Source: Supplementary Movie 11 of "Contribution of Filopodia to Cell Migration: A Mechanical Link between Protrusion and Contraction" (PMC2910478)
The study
The authors film live B16F1 mouse melanoma cells expressing pairs of fluorescently tagged actin-binding, motor or adhesion proteins, and ask how filopodia behave during migration. They use "filopodia" for all peripheral actin bundles, including microspikes and retraction fibres, and distinguish stationary ones from lateral ones, which move sideways relative to the leading edge.

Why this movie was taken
It belongs to a set testing markers of adhesions to the substrate. A transiently transfected cell migrates on laminin-coated glass (5 µg/ml), with no drug treatment. Left panel: mCherry-actin (actin, grey). Middle panel: zyxin-GFP (the adhesion protein zyxin, grey). Right panel: merge, actin red and zyxin green, overlap yellow. Live wide-field fluorescence, 100x oil objective, images stated to be 30 s apart; no clock or scale bar is visible in the frames shown.

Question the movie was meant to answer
Is zyxin found at filopodia, on which kinds and where along them, and how do those filopodia behave over time?

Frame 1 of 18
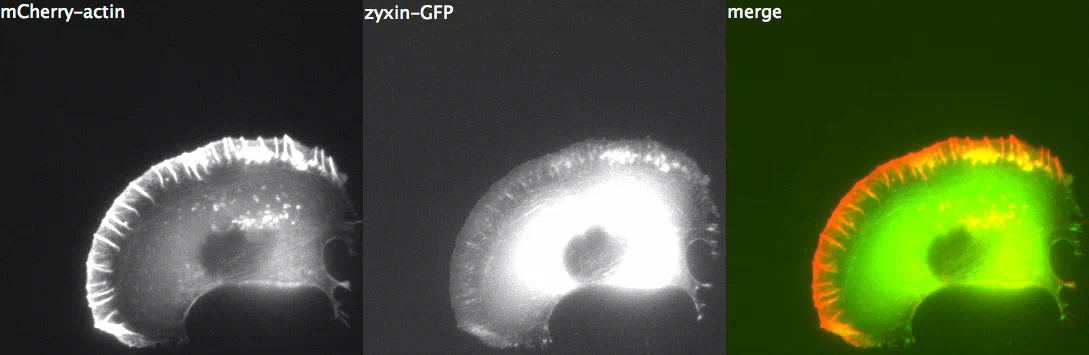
This B16F1 melanoma cell is polarised for crawling: a broad, convex lamellipodium leads, while the concave rear ends in thin retraction fibres. In such cells, Arp2/3-nucleated actin polymerises against the front membrane and flows rearward, and parallel filaments gather into bundles, the microspikes and filopodia. Integrins binding laminin couple this actin to the substrate. Zyxin joins adhesions as they come under tension, binding α-actinin and Ena/VASP proteins, so its position along a bundle should report where that bundle is engaged with the substrate.

Here mCherry-actin marks a dense rim crossed by many roughly radial bundles, most embedded in the lamellipodium and barely projecting beyond it. Zyxin-GFP is uneven along this front. It forms strong patches just behind the edge at the crest of the arc, overlapping the inner parts of the actin bundles. Along the left flank it makes only faint streaks, mostly on the inner two thirds of bundles rather than at their tips, but a brighter patch lies on the dense actin at the flank's rear corner. Adhesion is therefore probably most developed at the crest. Zyxin also dots the fibres at the right side and rear, probably residual attachments. The glare around the nucleus is mostly soluble zyxin in thick cytoplasm, which could hide adhesions beneath.

One frame cannot separate stationary from lateral bundles; the test is whether zyxin-rich bundles hold their place while others drift sideways.

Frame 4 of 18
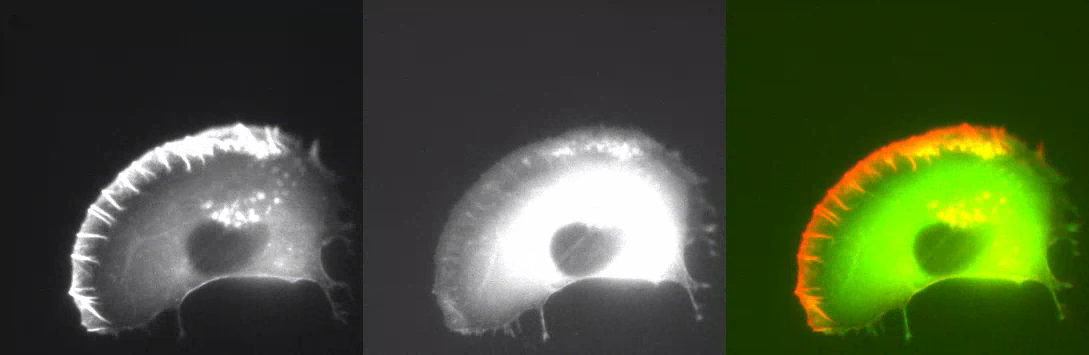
The cell keeps crawling over about 90 s, extending its lamellipodium toward its crest and left while its right shoulder loses its dense actin rim. This suggests that protrusion is shifting leftward, although a ruffle lifting out of focus could also dim the shoulder.

Some neighbouring bundles on the left flank are converging, while most mid-flank bundles simply move outward with the edge and keep their order. A closely spaced pair draws its tips together and becomes one bundle. Near the rear corner a separate group pinches into a cone whose shared tip shifts along the membrane toward the crest. At least these tips must slide, probably through lateral drift followed by cross-linking. Zyxin stays faint along the flank shafts, consistent with weak anchorage, but forms a small spot at the cone's shared tip, where dense actin and thicker cytoplasm may contribute. Soft focus limits this reading.

At the crest, the zyxin-rich zone advances and extends leftward with the front while fading on the right, so adhesions are probably being renewed rather than persisting as fixed sites. Most individual bundles there are too crowded to follow. Zyxin still marks the ends of rear fibres, which lengthen as the body moves away, supporting their role as residual attachments.

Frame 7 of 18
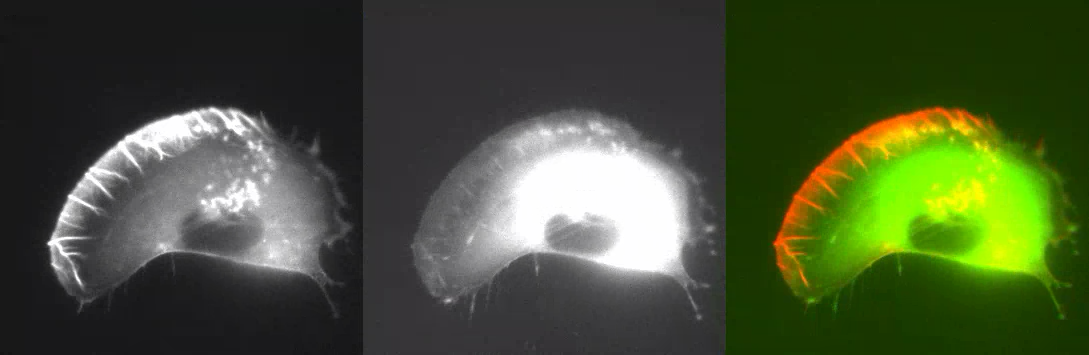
The cell now spreads fastest along its left flank, and the bundles there lengthen inward as the lamellipodium widens and advances. Several mid-flank bundles are stationary filopodia, their tips carried almost straight outward with the edge; a forked pair among them fuses into one. The cluster at the rear corner is lateral: its shared tip slides along the membrane toward the crest, about twice as far as the edge advances, and gathers neighbouring bundles until the lowest lies almost parallel to the membrane. Inner ends stay splayed, so the tips probably slide before the shafts zip together by cross-linking.

Zyxin is weak on stationary and moving bundles alike, and lies on their inner parts rather than their tips, except for a small spot at the cluster's shared tip. Two zyxin streaks hold their place while the edge moves outward, as expected of substrate adhesions. One lies on the inner half of a bundle, which shifts off it in the last 30 s. The other sits just inside the inner end of a longer bundle, its link unproven. Zyxin-rich bundle bases persist near the crest.

At the rear, one zyxin-tipped fibre lets go early in this interval. Its tip slips inward, slowly and then about as fast as the body advances, until only a stub remains, probably because its attachment yields. The rear margin flattens and moves forward, and the nucleus flattens beside it.

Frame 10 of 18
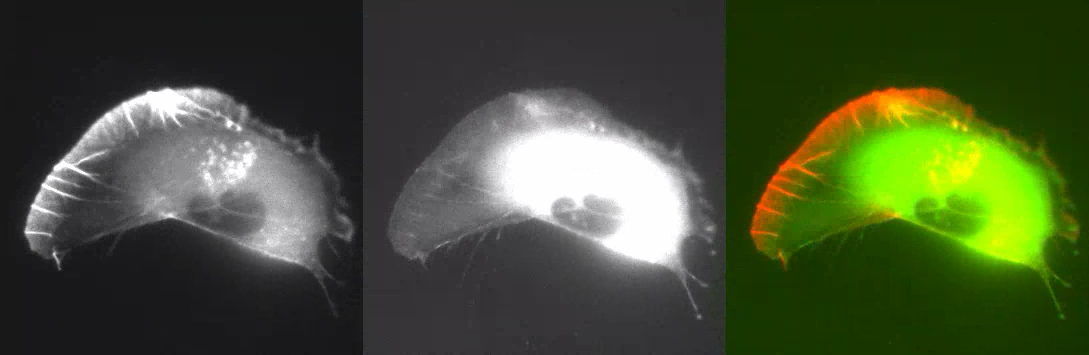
Two groups of flank filopodia now move laterally toward the cell's trailing wing, while the bundles between them stay put and ride outward with the advancing lamellipodium. One branched bundle tilts over, slides its tip down the edge and joins the tip of its lower neighbour within about 60 s, probably the same bundle throughout, travelling more than twice as far along the membrane as the edge advances. The corner cluster reverses its earlier drift, sweeps around to the wing tip and ends as a short projecting stub, so a lateral filopodium can probably become a retraction fibre.

Zyxin is weak on both kinds, again on inner shafts and little at tips, so it does not separate sliding bundles from stationary ones here. The two fixed streaks noted earlier persist for another 30 to 60 s, then vanish. Faint zyxin lines extend inward alongside thin actin fibres running from the flank toward the concave rear, perhaps as bundle bases join contractile fibres.

At the crest, bundles converge into one dense focus. A zyxin streak reaches the edge there briefly, then becomes a diffuse patch while the row of discrete patches dims, suggesting adhesion turnover, although focus change could contribute.

At the opposite rear corner, a fibre's zyxin-marked tip stays where it was at the start as its shaft lengthens, supporting stable anchorage. Beside it a small actin-rich sheet grows over zyxin spots that have also not moved.

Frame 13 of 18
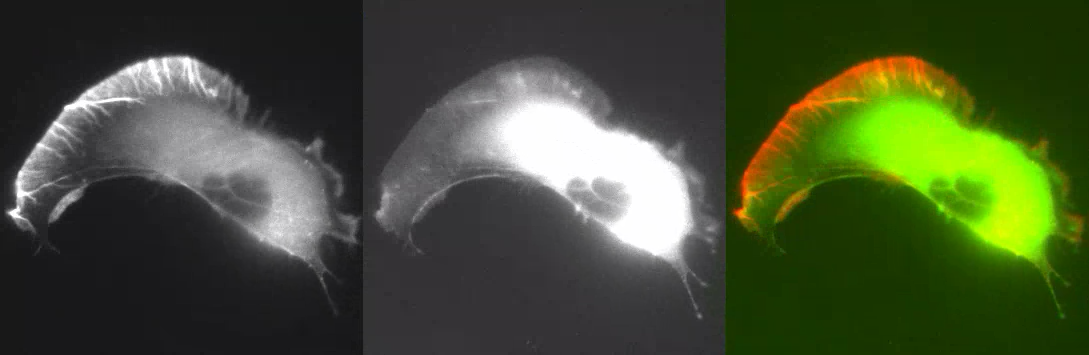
The left rear margin releases and retracts, leaving the advancing front as a narrow, curved wing. Most of the inward movement occurs within 30 s, as the thin rear fibres disappear, probably when attachments fail under myosin-driven tension. A smooth actin arc then borders the concavity with a distinct zyxin line along its edge, as expected of a cable under tension, while a small actin-rich protrusion grows from the wing's inner margin, so actin assembly is not confined to the front.

Mid-flank filopodia that had held their place now merge at a shared tip and slide down toward the wing tip. Their longest shaft aligns with the rear arc before dimming, strengthening the idea that lateral bundles feed actin into contractile fibres. The crest's dense focus probably resolves into a branched, oblique bundle whose tip slides down the flank, more than twice as far as the edge advances, while new radial bundles fill the crest.

A zyxin streak lies along that oblique bundle, easier to see but scarcely stronger than the zyxin on earlier flank bundles, whereas the merged bundle carries almost none. Zyxin also brightens at the wing tip over dense actin, where thickness may contribute. Lateral sliding is therefore compatible with some zyxin on the shaft. The opposite rear fibre's zyxin-marked tip still holds.

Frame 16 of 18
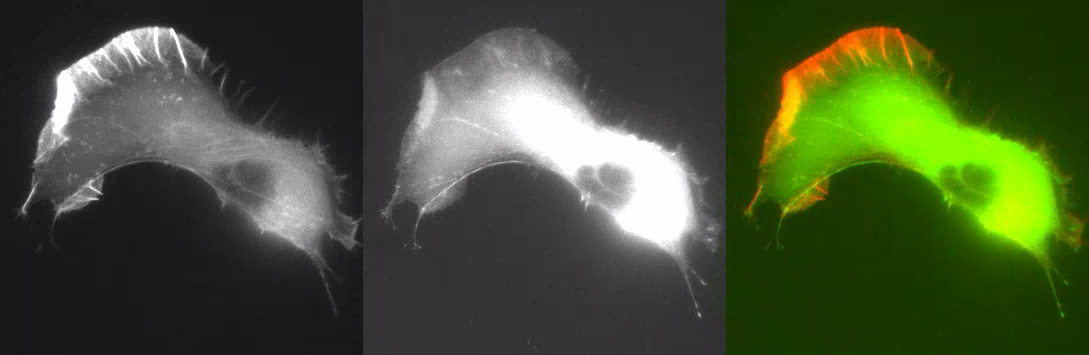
The lower left flank loses its flat lamellipodium, which probably lifts and folds back as a ruffle where adhesion is weak. Within 30 s its row of bundles is replaced by a dense actin band, whose upper end then climbs steadily toward the crest, taking in further bundles as the crest itself keeps advancing. Zyxin brightens in the same shape, so membrane thickness probably explains much of this signal. The wing-tip brightening noted earlier may likewise be partly folding. By the end a thin sheet spreads outside the band, and the inner-margin protrusion grows its own projecting bundles.

The oblique bundle's tip slides on down the flank and meets the climbing fold, which absorbs it. A long zyxin-lined fibre with faint actin then runs inward from there, fitting conversion of a lateral bundle into a contractile fibre, though continuity is unproven.

Along the right shoulder the lamellipodium withdraws, leaving a row of spikes, probably former microspikes turned retraction fibres. Zyxin marks these only faintly, but stays at the wing's trailing fibres and the still-fixed rear fibre tip.

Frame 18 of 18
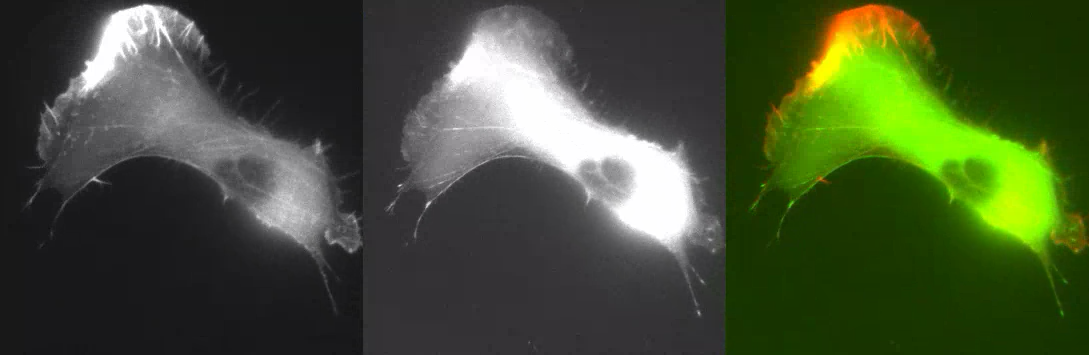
The left flank keeps folding back over this last minute, probably where weak adhesion cannot hold the lamellipodium down. The dense actin band climbs toward the crest, and the front narrows as it advances. The crest's bundles crowd toward the fold, sliding sideways with little matching zyxin. Zyxin brightens in the band's own shape, again probably from thickness. Below it, a fresh thin sheet re-forms and grows short projecting bundles with little zyxin.

The zyxin-lined fibre swings nearly level and now reaches the new sheet, with actin along it. It probably pivots under tension between flank adhesions and the advancing body, supporting a contractile identity, though its origin in a lateral bundle remains unproven.

The inner-margin protrusion collapses within 30 s to a few spikes, then shrinks to a small stub with little zyxin. Nearby trailing fibres keep bright zyxin at their bases, and the rear fibre's tip stays fixed. Zyxin therefore marks load-bearing attachments more consistently than mobile filopodia.

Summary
This melanoma cell crawls by coupling Arp2/3-driven lamellipodial actin assembly to laminin adhesions, while myosin probably pulls the rear forward. Taking frames as 30 s apart, the cell begins with a convex front ribbed by actin bundles, zyxin patches at its crest and rear corner, and residual attachments behind. By 3 min protrusion has shifted to the left flank, where several bundles hold their place and lengthen inward while a corner cluster slides toward the crest and gathers its neighbours. By 4.5 min that cluster has swung back to the trailing wing and become a projecting stub, and one branched bundle has slid down to join its neighbour. By 6 min the left rear margin has released and retracted, and an actin arc edged with zyxin borders the concavity. By 7.5 min much of the flank's lamellipodium has become a dense actin band, probably a folded ruffle that climbs toward the crest, and the right shoulder has withdrawn to spikes. By 8.5 min the crest has advanced and narrowed, a thin sheet has regrown below the fold, and the cell is stretched toward a rear fibre whose zyxin-marked tip has stayed almost fixed since the first frame.

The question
Partly answered. Zyxin occurs at many filopodia, strongly at bundle bases near the crest (frames 1 to 7) and weakly on the inner two thirds of most left-flank bundles, with little at tips. The exception is a small spot at the corner cluster's shared tip (frames 3 to 7), where thickness may contribute. Several mid-flank bundles are stationary for 3 min or more; others slide, with tips moving about two to three times as far as the edge advances. Both kinds carry similarly weak zyxin, so a stationary, zyxin-rich class at the front is not established, though few bundles could be compared. Zyxin is strongest and most persistent on trailing attachments: the right rear fibre tip and neighbouring spots hardly move in 8.5 min. A left rear fibre, in contrast, let go after frame 4 although its tip was zyxin-rich. Projecting right-shoulder spikes are only faintly marked (frame 16). In other cells zyxin was not found as a core component of myosin-X-induced filopodia, explained by their low force (PMC6345628), which fits the weak tip signal here. Soluble zyxin, thickness and focus limit the comparison.

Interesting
The nucleus changes from rounded to flattened by frame 7 and lobed by frame 10, and stays lobed. It may be deformed by cables or by squeezing during body retraction. The shape change is fairly certain, the cause is not. Imaging lamin and myosin II, with blebbistatin or LINC-complex disruption, would test this.

Bright actin-channel puncta beside the nucleus are present from the first frame to frame 11, then mostly vanish within about 60 s, by frame 13. They could be actin-coated endosomes, mCherry-filled lysosomes or dorsal actin structures. Because the image also becomes sharper at the front between frames 11 and 12, a focus shift may explain the loss, so dispersal is uncertain; their identity is unknown. Lifeact, endosomal and lysosomal markers in confocal stacks would separate these.

A zyxin-lined fibre runs inward from the folding flank in frame 16 and lies nearly level in frame 18. A lateral filopodium may be recycled into a contractile cable; confidence is low to moderate because continuity was lost. Photoactivated actin could track its filaments, and myosin imaging with laser cutting could test tension.

